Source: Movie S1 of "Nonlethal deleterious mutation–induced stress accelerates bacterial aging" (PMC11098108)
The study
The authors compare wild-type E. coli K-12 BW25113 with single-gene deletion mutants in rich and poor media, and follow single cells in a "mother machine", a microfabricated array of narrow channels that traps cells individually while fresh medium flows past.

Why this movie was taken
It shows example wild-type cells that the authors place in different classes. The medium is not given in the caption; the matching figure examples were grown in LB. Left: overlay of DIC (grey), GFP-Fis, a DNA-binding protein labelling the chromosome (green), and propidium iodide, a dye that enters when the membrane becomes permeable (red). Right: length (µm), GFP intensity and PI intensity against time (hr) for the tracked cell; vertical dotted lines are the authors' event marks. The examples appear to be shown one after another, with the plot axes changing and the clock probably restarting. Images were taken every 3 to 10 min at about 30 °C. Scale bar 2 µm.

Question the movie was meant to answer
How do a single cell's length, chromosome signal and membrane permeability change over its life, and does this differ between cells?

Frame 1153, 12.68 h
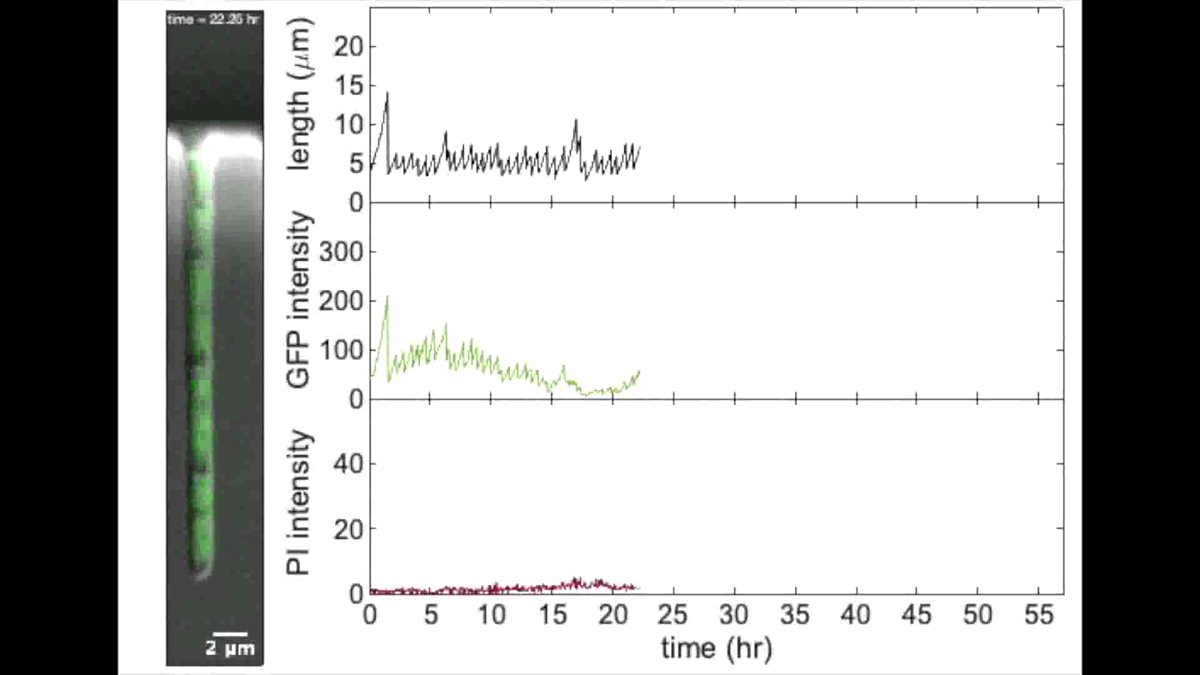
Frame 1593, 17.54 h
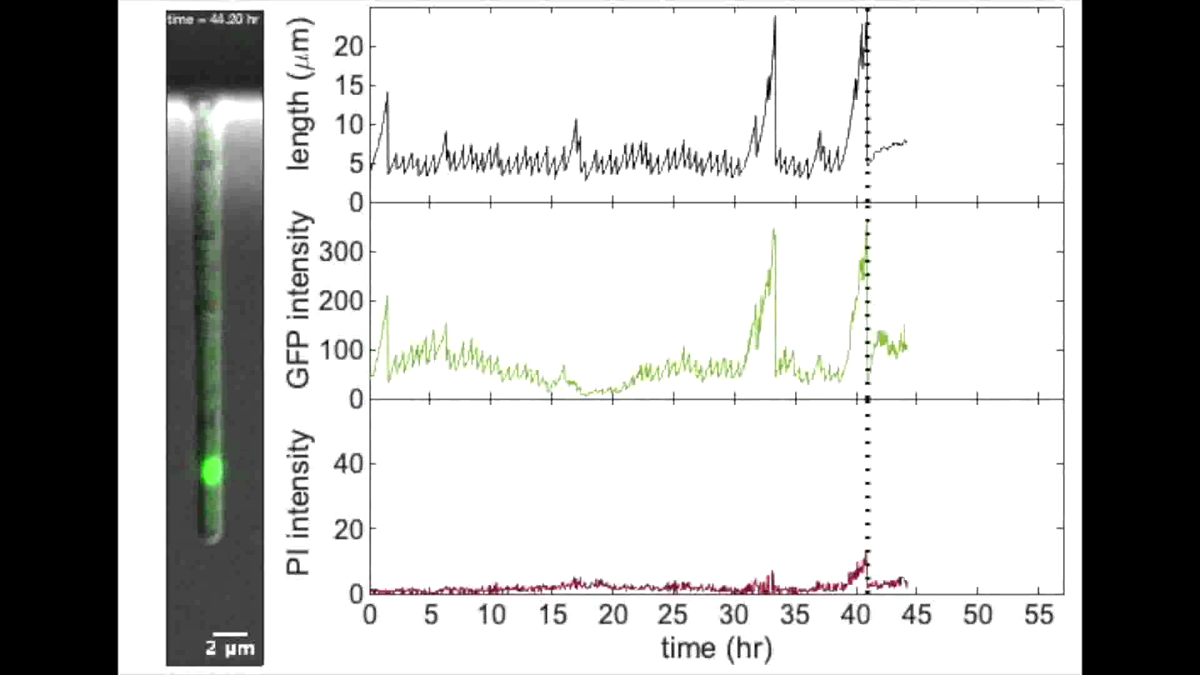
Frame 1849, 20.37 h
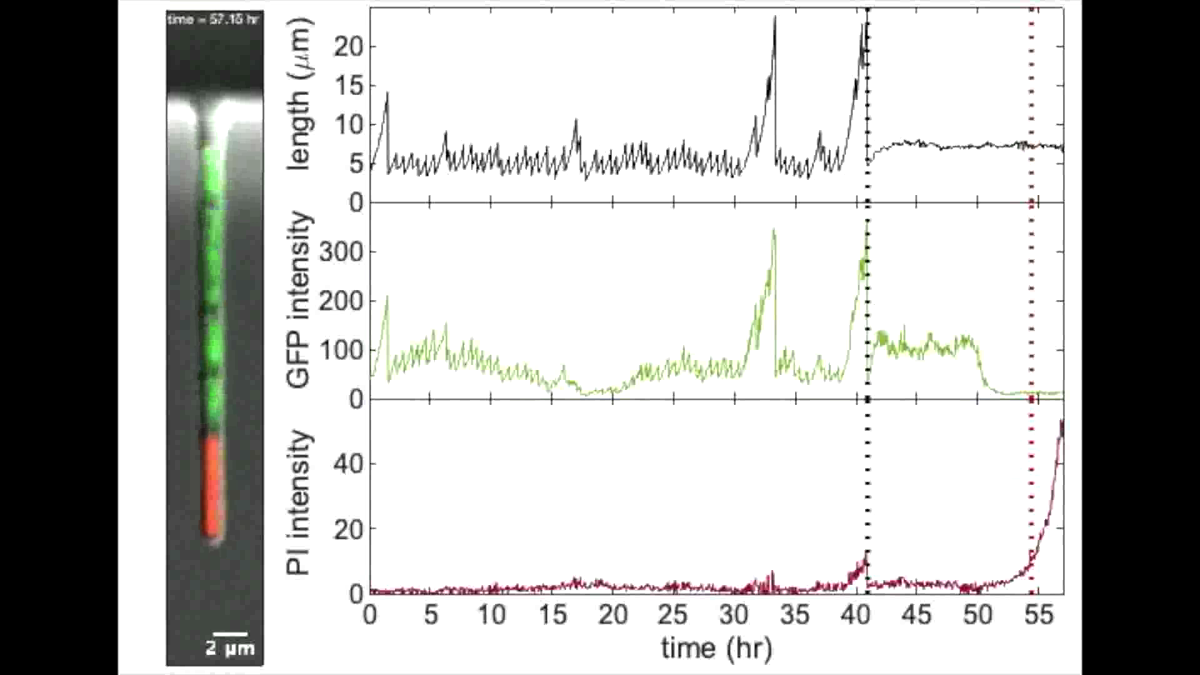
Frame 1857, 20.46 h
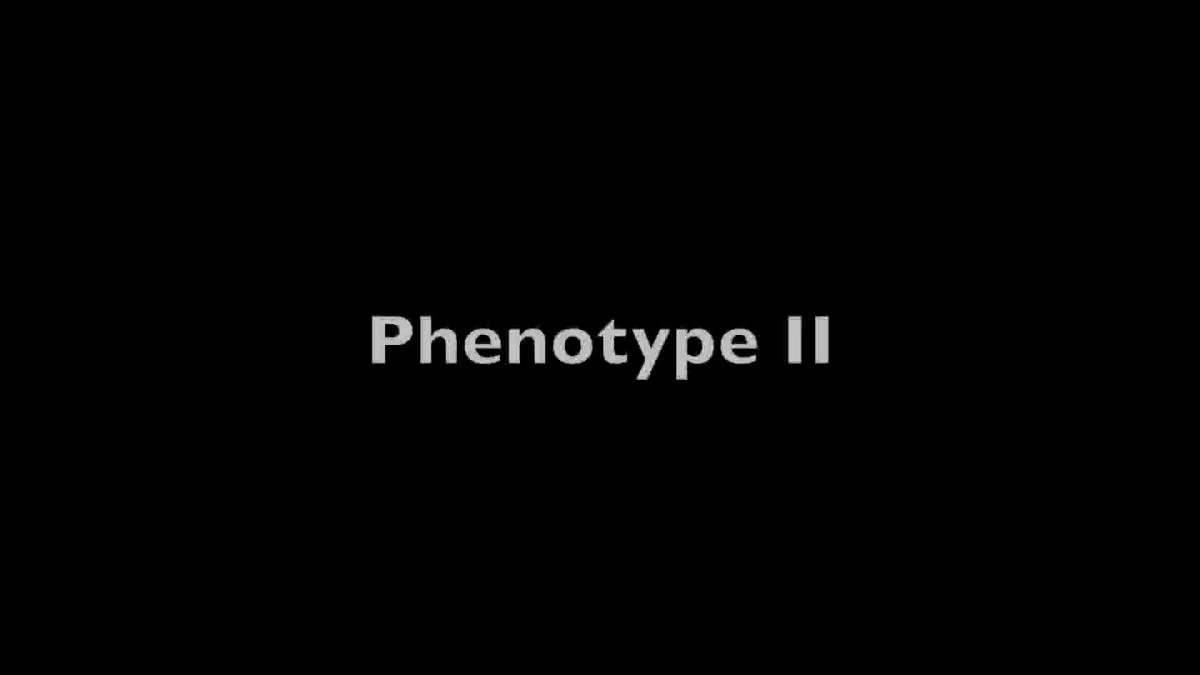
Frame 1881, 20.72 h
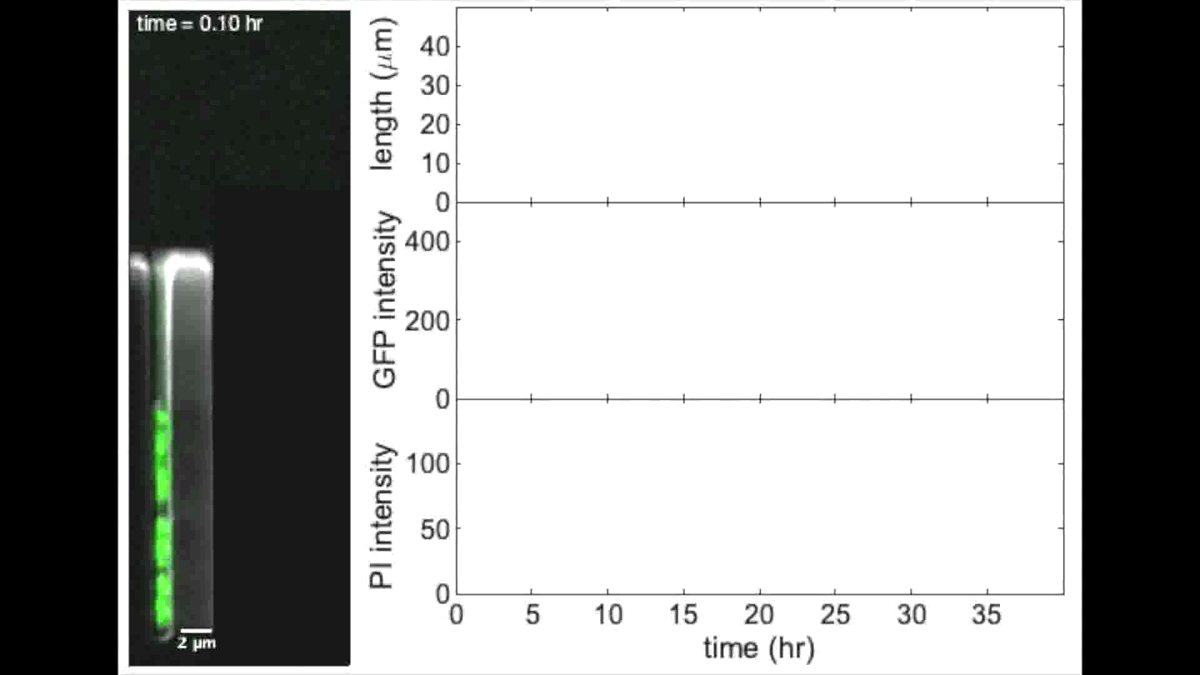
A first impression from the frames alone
Compact Fis mass disappears in place hours before the envelope admits PI. After the last division (~41 h clock) Fis sits in one compact mass that persists for about 9 h. From about 50 h it shrinks in place and total GFP falls from ~100 to ~10 in roughly two hours, while PI stays low until after ~52 h. Simple release of Fis from DNA would spread the signal but keep the total. Bulk leakage is unlikely while the much smaller PI is still excluded. Neighbours were about as dim near 44 h, when her mass was still bright, and they later brightened while she did not, so the loss is hers. Inference: proteolysis of Fis, DNA breakdown followed by Fis turnover, or acidification quenching GFP inside a sealed cell. This would be a separate internal stage between arrest and permeabilization.

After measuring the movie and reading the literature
Chromosome-marker glow vanishes before a cell leaks
In one arrested E. coli cell, the green DNA-binding marker stayed packed in one lump for about eight hours, then faded within about an hour and a half, before a red death dye was measurably inside; the source paper already plots this loss and mentions it in a caption.

What cannot be tested comes first. This is one cell (1 of 1 type Ib shown), with one reporter and no DNA dye, pH sensor, second protein or mutant. The only other movie cannot test it. Cause, and any 'stage' shared by other cells, are therefore open.

What is seen: the mother stops dividing at about 41 h. Over the next hour her GFP-Fis roughly triples and gathers into one compact body slightly mouthward of mid-cell. Her plotted signal is then flat at 108 +/- 8 for nearly eight hours, falls to half by 50.3 h and to a tenth of its range by 51.05 h, and settles at 13. Propidium iodide is 2-3 during the fall, about 3.8 near 52 h, and then doubles every 0.9 h to the lysis mark at 54.4 h. The order the first reader described holds for this cell.

Several measurements count against reading it simply. All cells in the channel dim about fourfold in the same window; imaging steps occur at 48.3 and about 50.4 h; and an earlier whole-channel dimming took her trace from about 100 to 10 reversibly. Matched for neighbour brightness, she still fell threefold during the loss and about sevenfold after, and stayed dark when neighbours recovered, so the loss is hers. 'Shrinks in place' is not shown, because the body is clipped in the display. 'Sealed' is not shown either: back-extrapolated PI is lost in noise before 51 h. I first took the even PI filling as a sign that the nucleoid had gone, but PI is equally even in the anucleate Ia cell and in type II, and I withdraw that.

The type II cell is a useful contrast. Its Fis bands spread evenly at 34.7 h with the total largely kept, and much GFP persists for hours after PI entry. That is what release from DNA looks like. In the Ib cell the diffuse signal vanished along with the mass, so release alone is not enough. Proteolysis is my preferred inference at somewhat under even odds, with early envelope failure the main rival. The compact body resembles drug-induced DNA supercompaction, but an aggregate is possible.

The source paper plots this trace in Fig. 6B, and its caption says GFP decreases before PI entry. Fig. 5 and Fig. S8 add no GFP timing. What remains is a compact body, an abrupt fall, and a tension with the text's statement that such cells keep their chromosome throughout life. The finding is real but already reported; its mechanism and frequency are unknown.

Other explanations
1. Slow early envelope failure with GFP-Fis escaping while PI is below threshold (about 27%). For: GFP loss and PI rise are contiguous; back-extrapolated PI is within noise; PI entry is slow. Against: a DNA-bound fusion is much larger than PI; in the type II cell GFP outlasts PI entry, still about 190-250 at 35.6-38 h.
2. Imaging, focus or display change as the whole cause (about 8%; certainly contributes to the overlay). For: neighbours dim about 4-fold together with her; steps at 48.3 and about 50.4 h; her trace fell from about 100 to about 10 and recovered at 16-22 h with the whole channel. Against: neighbour-matched loss is 3-fold during and about 7-fold after; no recovery when neighbours recover; the plotted trace barely follows the 48.3 h step; DIC sharpness fell only slightly, 1.19 +/- 0.19 to 1.03 +/- 0.10.
3. GFP-Fis aggregate, not a nucleoid, later dissolved and degraded (about 12%). No DNA stain distinguishes it.
4. Acid quenching of GFP (about 8%). Needs a very acid cytosol (established knowledge), unlikely in flowing LB; not tested.
5. Photobleaching or plasmid loss by dilution: rejected. Flat plateau, no divisions.

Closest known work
Nearest: PMC11098108 (source, opened). Same cell, same trace, GFP decrease before PI stated. Left over: the compact mass, the abrupt fall after a flat plateau, and the tension with 'preserve their chromosome'; all n = 1.
PMC12462666 (opened, passages): genotoxic drugs cause RecN/RecA-dependent DNA supercompaction into a dense mid-cell nucleoid. Same look as the compact body after a filamenting last cycle; the passages read do not cover spontaneous arrest or later loss before PI.
PMC5007472 (opened, passages): time-resolved PI with calcein; calcein lost as PI enters, and in aged yeast another dye changes before PI. Same idea of ordering death events, other probes.
PMC11246515 (opened, passages): nitrogen-starved E. coli slowly degrade cytoplasmic proteins, partly by unknown proteases. Makes proteolysis possible; slower, and not LB.
PMC12974527 (opened, no Fis passage found): degradation generally slower in stationary phase.
PMC5738893 (opened, passages): mother machine, GFP reporters, endpoint PI; no order of loss.
PMC3547828 (search abstract only): Fis low in stationary phase.

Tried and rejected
Withdrawn: even PI as support for a dismantled nucleoid; the anucleate Ia cell and the type II cell are just as even. Early red in type II (23-32, correlated with green) is probably bleed-through or compression and was not used; its PI readings near 34.8-35.2 h are contaminated by the red dotted line. First crop missed the channel (redone in 5). Digitised points near 54.1-54.7 h were contaminated by the dotted line and excluded; a fit failed and was redone (26). Automatic axis reading for Ia and II failed. Overlay width as a size measure rejected (clipping). Neighbours at 44 h as a simple control rejected (brightness step at 48.3 h). Searches (open PMC titles and abstracts only) found no paper ordering nucleoid-protein loss before PI in spontaneously dying E. coli.

